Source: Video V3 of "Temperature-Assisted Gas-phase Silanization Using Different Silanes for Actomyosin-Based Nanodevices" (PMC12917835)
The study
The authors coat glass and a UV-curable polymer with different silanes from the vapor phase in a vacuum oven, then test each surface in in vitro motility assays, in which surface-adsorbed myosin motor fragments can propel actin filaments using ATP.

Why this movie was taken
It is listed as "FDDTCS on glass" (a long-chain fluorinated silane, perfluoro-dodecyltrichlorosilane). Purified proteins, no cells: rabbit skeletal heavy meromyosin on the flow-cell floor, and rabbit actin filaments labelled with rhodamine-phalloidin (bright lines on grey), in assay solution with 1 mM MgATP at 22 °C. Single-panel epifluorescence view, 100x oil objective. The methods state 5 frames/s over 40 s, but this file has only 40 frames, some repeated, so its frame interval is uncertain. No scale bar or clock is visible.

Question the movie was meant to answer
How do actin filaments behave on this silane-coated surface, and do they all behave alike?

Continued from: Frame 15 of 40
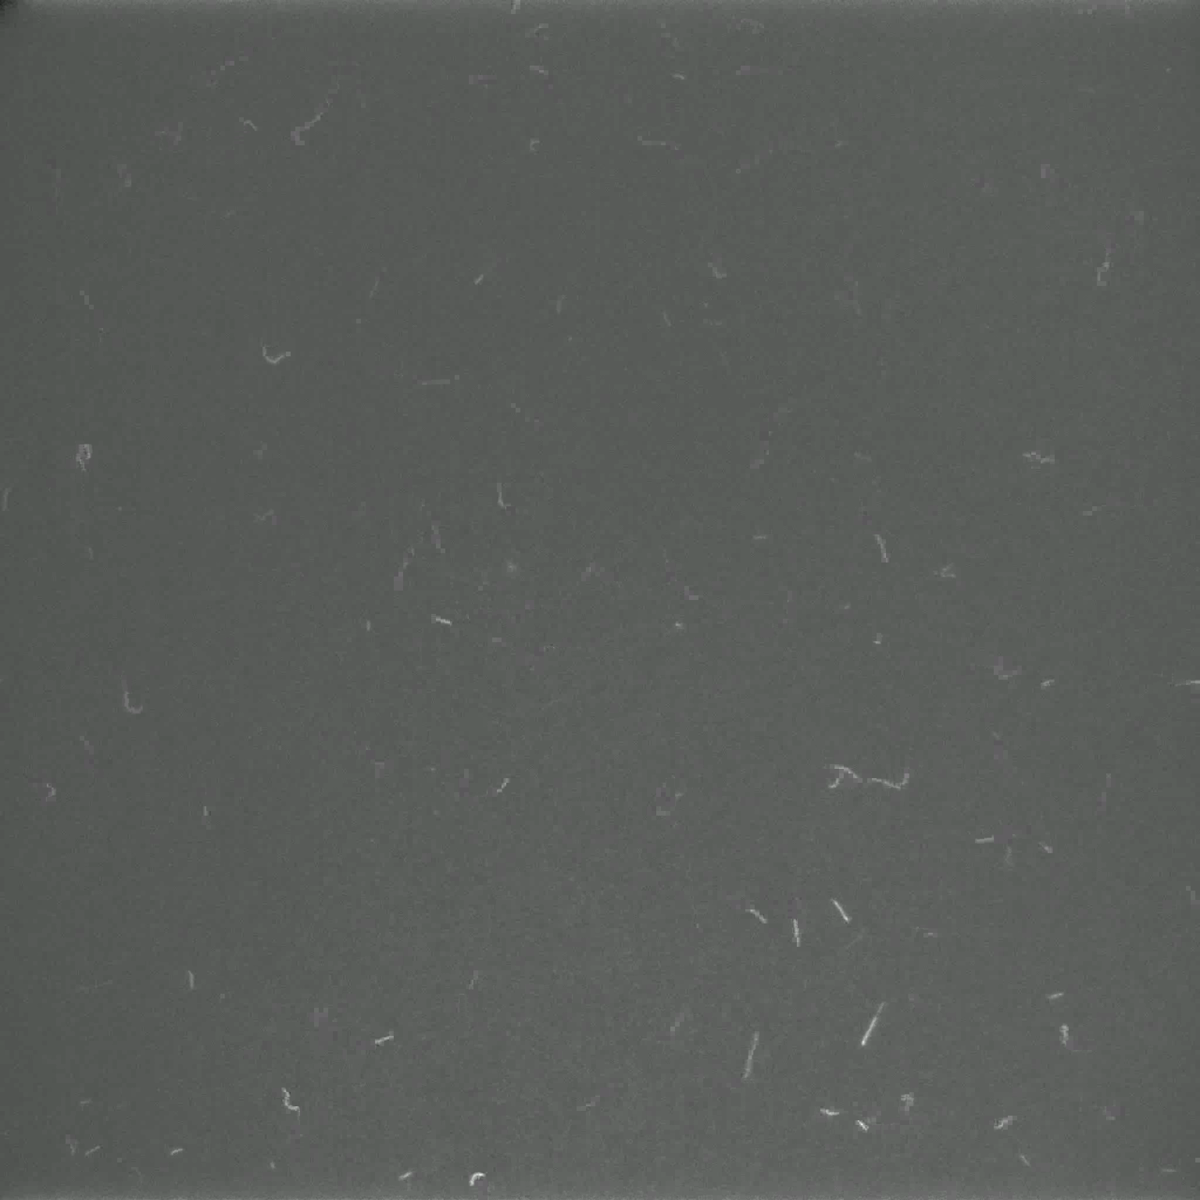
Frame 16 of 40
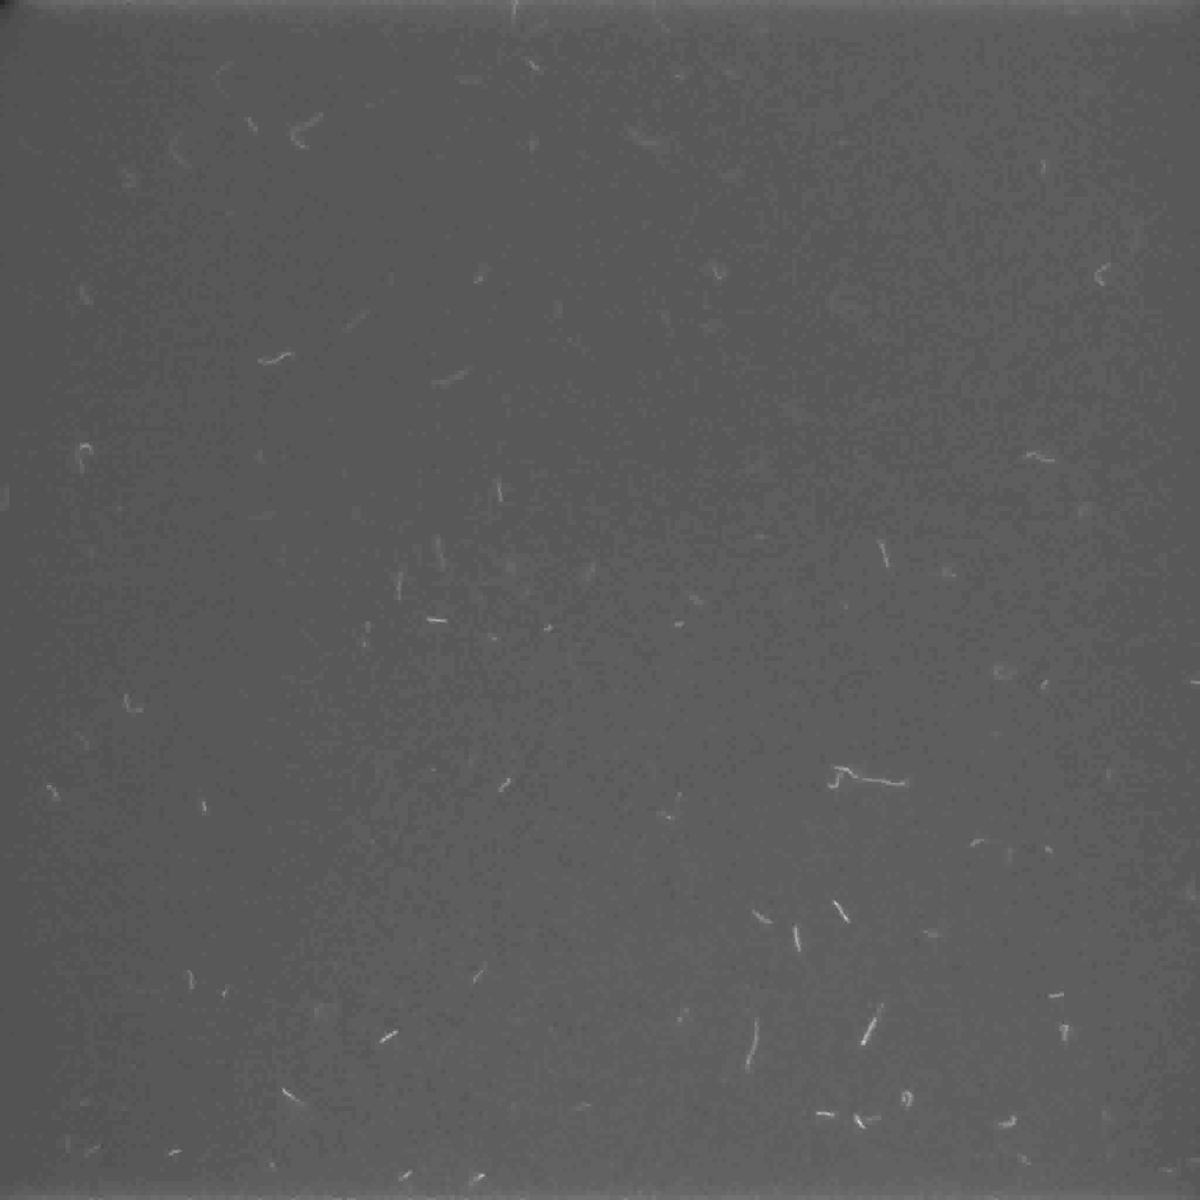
Active heads continue to reshape bent filaments, and much of this interval's change is straightening. The longest filament's neighbour loses the upturned hook at its far end and becomes nearly straight, with its near end almost touching the longest filament, whose arch persists. Its rear has probably been drawn into line behind the front. A kinked filament near the lower edge also loses its sharp folds, but its upper, leading tip stays where it was, so the rear has probably relaxed behind a hold that persists; coarser compression in this frame blurs its faint rear.

The long filament in the upper field now has a V shape, its lower end turned outward. This favours a deflected front over the stopped one I considered earlier. Across the field, the ring has opened further into a hook, with one end free of the loop, so its tight circling or its hold may be ending.

Two of the three clustered rods advance slightly again while the third and the bright rod stay fixed, so behaviour remains mixed.

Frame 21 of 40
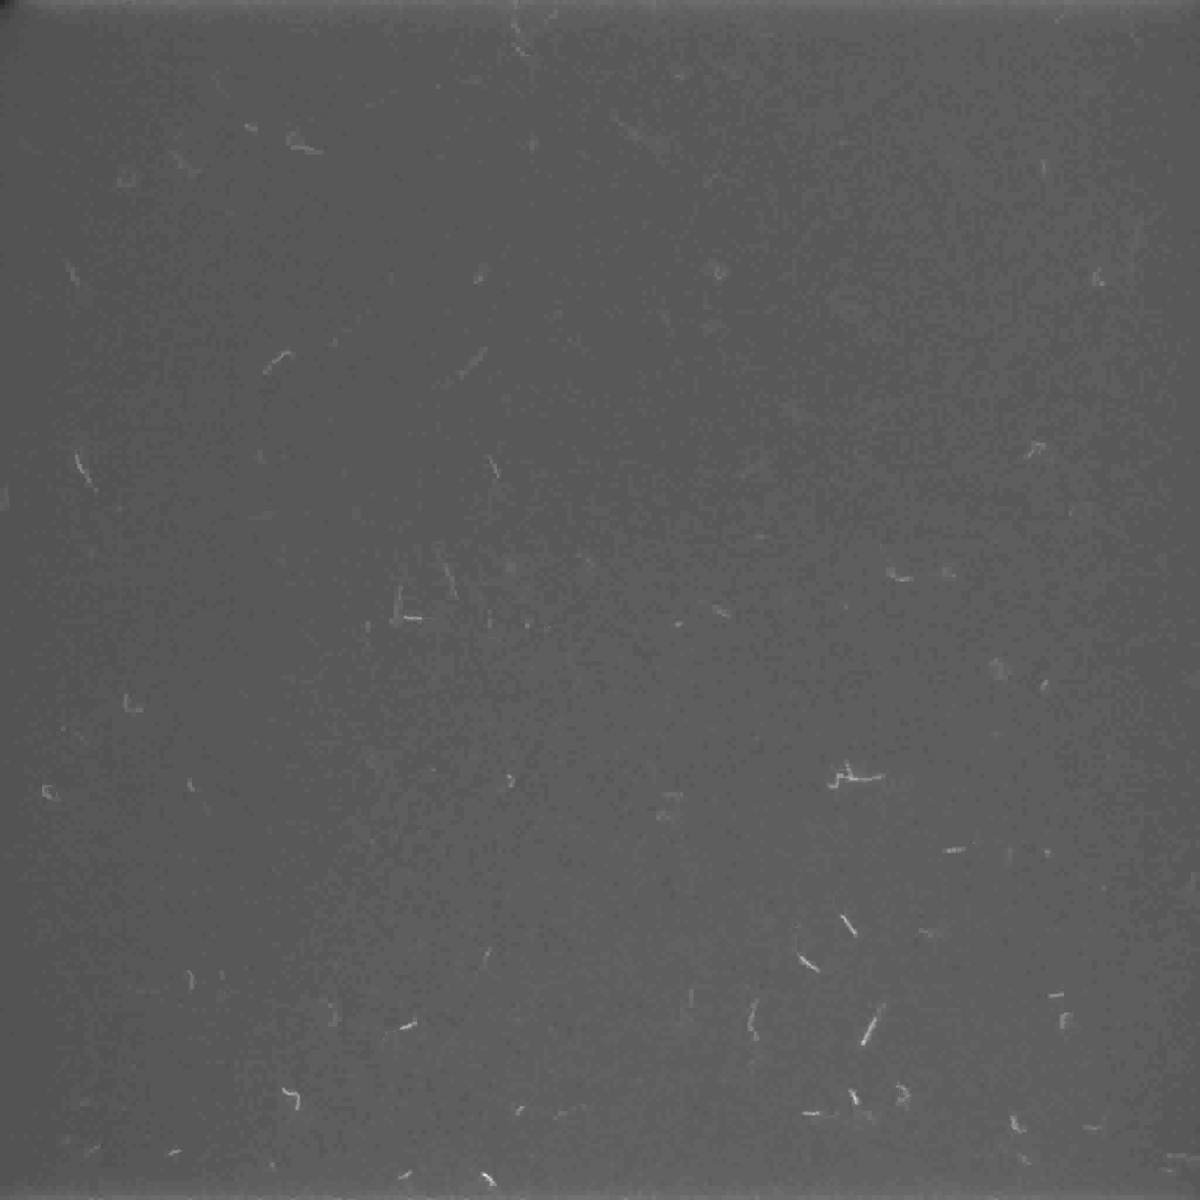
Working heads steer filaments around bends and carry one out of a long-lasting loop. Across the field, the filament that had circled on itself since the start unbends and slides off along a shallow curve, with the end that projected from the loop leading. Its hold has probably failed, or its front has turned out of the circle. In the upper field, the V-shaped filament draws its upper arm through the bend while its lower end lengthens outward, so the rear follows the path the front took. This strengthens the deflected-front reading. The longest filament's neighbour also advances: its far end draws in and its near end now meets or crosses the persistent arch. Active heads can carry one filament over another, so contact alone need not stop it.

Of the three clustered rods, one follows a curved path. The rod that had stayed still advances by about half its length and then stops again. The third, which had been gliding, swivels and disappears, probably because its last few attachments let go.

Other holds persist. The filament near the lower edge bends sharply again around the same fixed tip, so its front was not released when it straightened. The bright rod does not move.

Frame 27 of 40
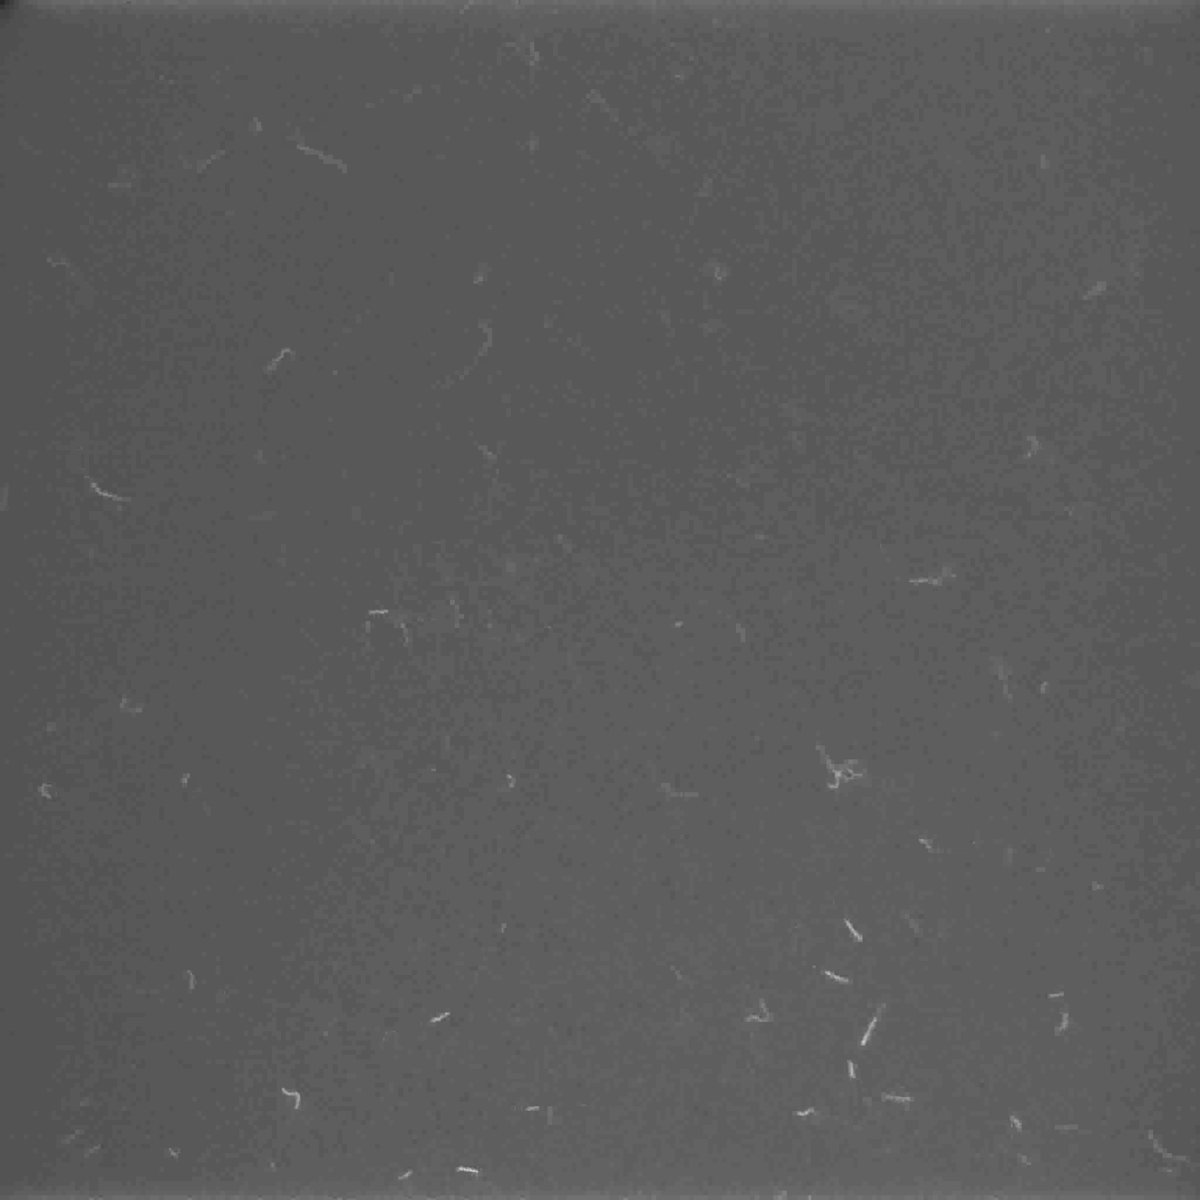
Working heads now carry one filament across another that remains pinned. The longest filament's neighbour draws its trailing arm into the arch while a new arm emerges on the opposite side; this is best explained by its front passing over or under the held filament, although their overlap hides the exact path. The crossing supports the earlier idea that contact alone need not stop transport. In contrast, the curved filament beside the bright rod draws up its lower end and crumples while its upper end barely shifts, probably because that leading end is held.

Other filaments continue freely. The V-shaped filament in the upper field has pulled through its bend and nearly straightened. Near mid-field, an apparent L separates as a short rod glides sideways and a fainter filament slides downward, so it was probably two crossing filaments.

Of the two remaining clustered rods, one advances clearly while the other barely creeps, perhaps slowed by a few resistant heads. The bright rod stays fixed.

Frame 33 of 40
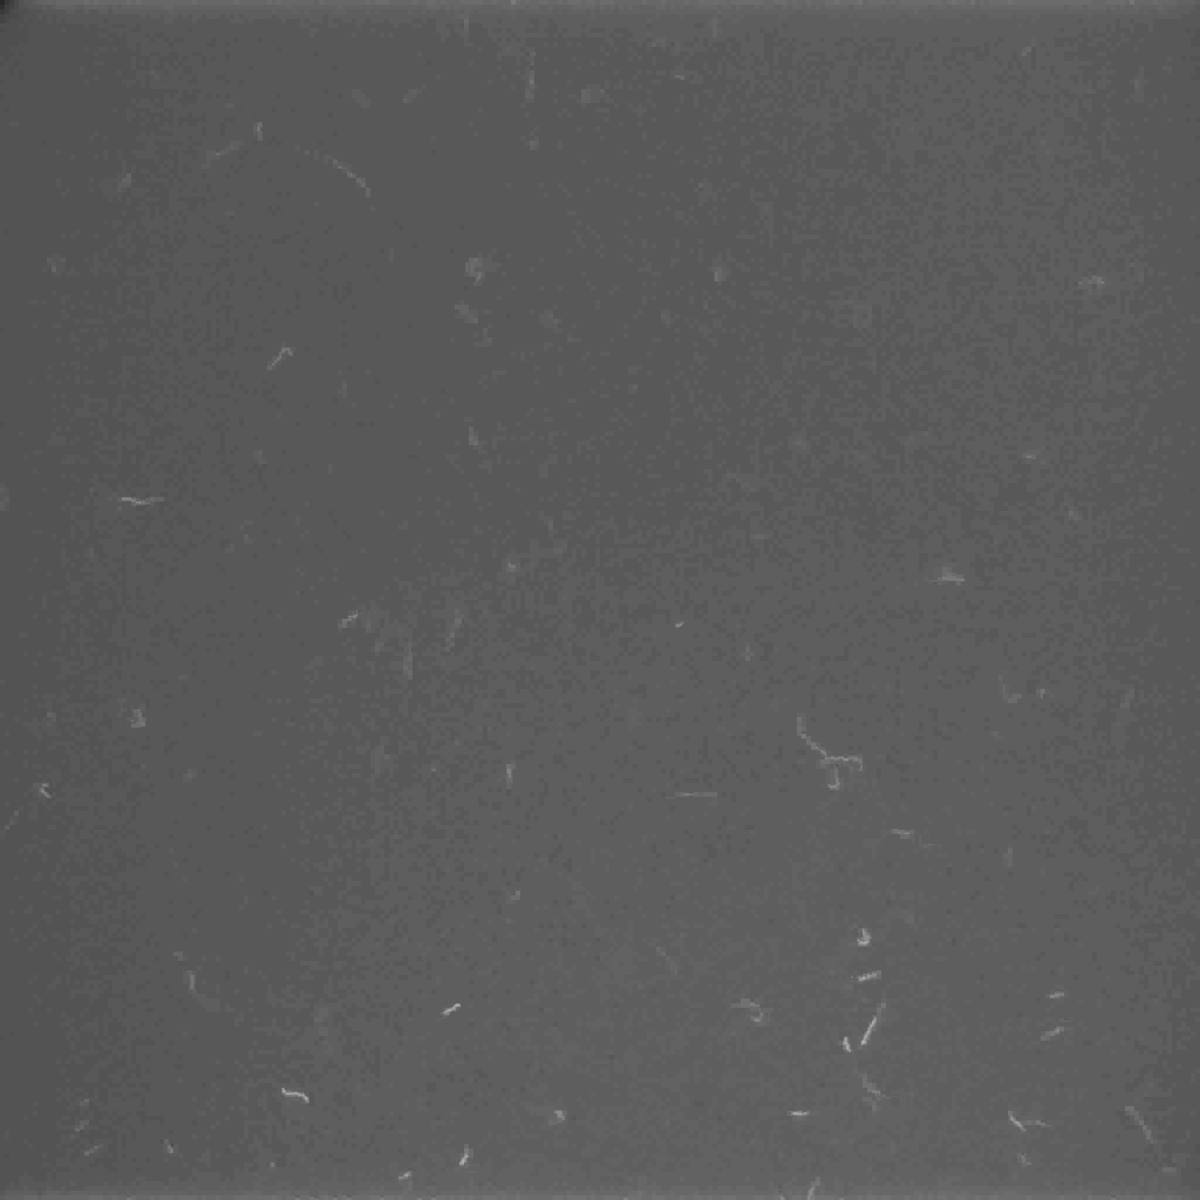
The crossing on the pinned filament continues: working heads push the new arm farther out beyond the arch, and its tip then turns sharply upward while the rest follows. That agrees with a leading front that is steered by the heads it meets. The longest filament stays held, but its loop opens into a flat-topped arch as the overlap thins, so the passing filament may have been distorting it, or only hiding its shape.

Holds still form and fail. Of the two remaining clustered rods, one curls its lower end into a tight hook and stops, as if its leading end was caught while rear heads kept pushing; the other keeps gliding, turning slightly. A small hook near mid-field keeps its shape for most of the interval and then straightens, and a larger hook in the lower field unbends too, suggesting released grips. The V-shaped filament and a curved one near the side edge glide on along smooth paths. The bright rod remains fixed.

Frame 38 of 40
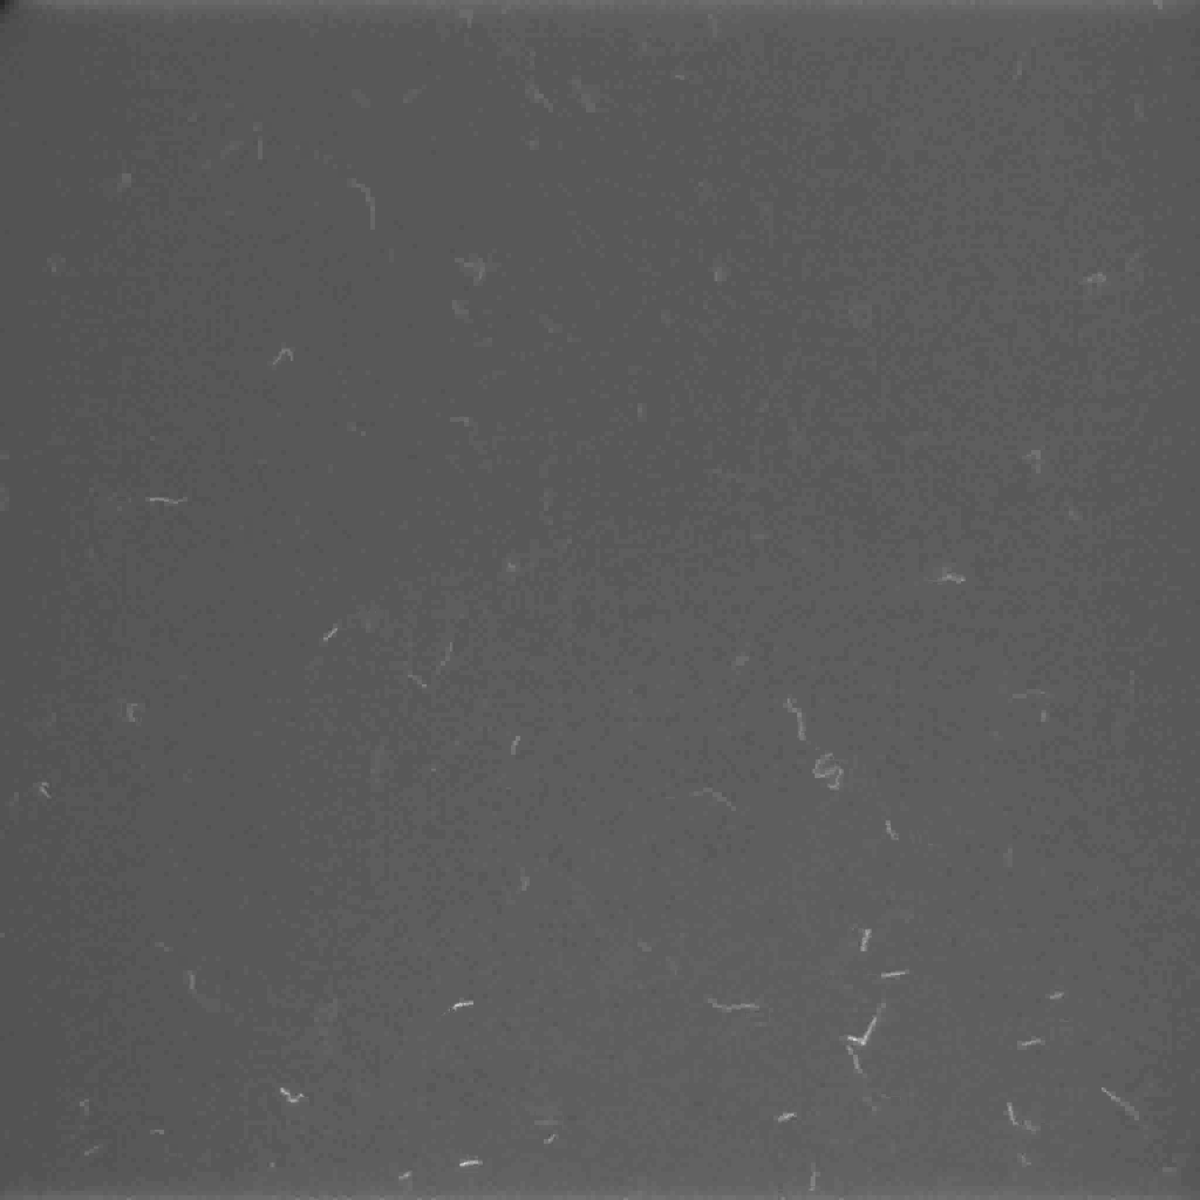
Working heads complete the crossing: the neighbour's rear pulls clear of the pinned longest filament, leaving a gap, and the freed filament glides away behind its leading tip. This confirms that a held filament need not block transport. The one left behind draws its flat upper arm in and becomes a compact S with its lower tip still in place, so it remains held and its rear heads are still working. The flat top was therefore mostly its own arm: the neighbour was already almost entirely beyond the arch.

Holds also fail abruptly. The clustered rod's tight hook persists for most of the interval, then straightens within one frame, as if a grip let go and the stored bend relaxed. The hook in the lower field extends more gradually along its axis.

Other behaviour remains mixed. The second clustered rod and several others glide freely, while a short filament near the lower edge, held at the same tip throughout, crumples further. Another slides toward the foot of the still-fixed bright rod, where the filament beside it bends over. One very short filament vanishes mid-interval, probably by detaching.

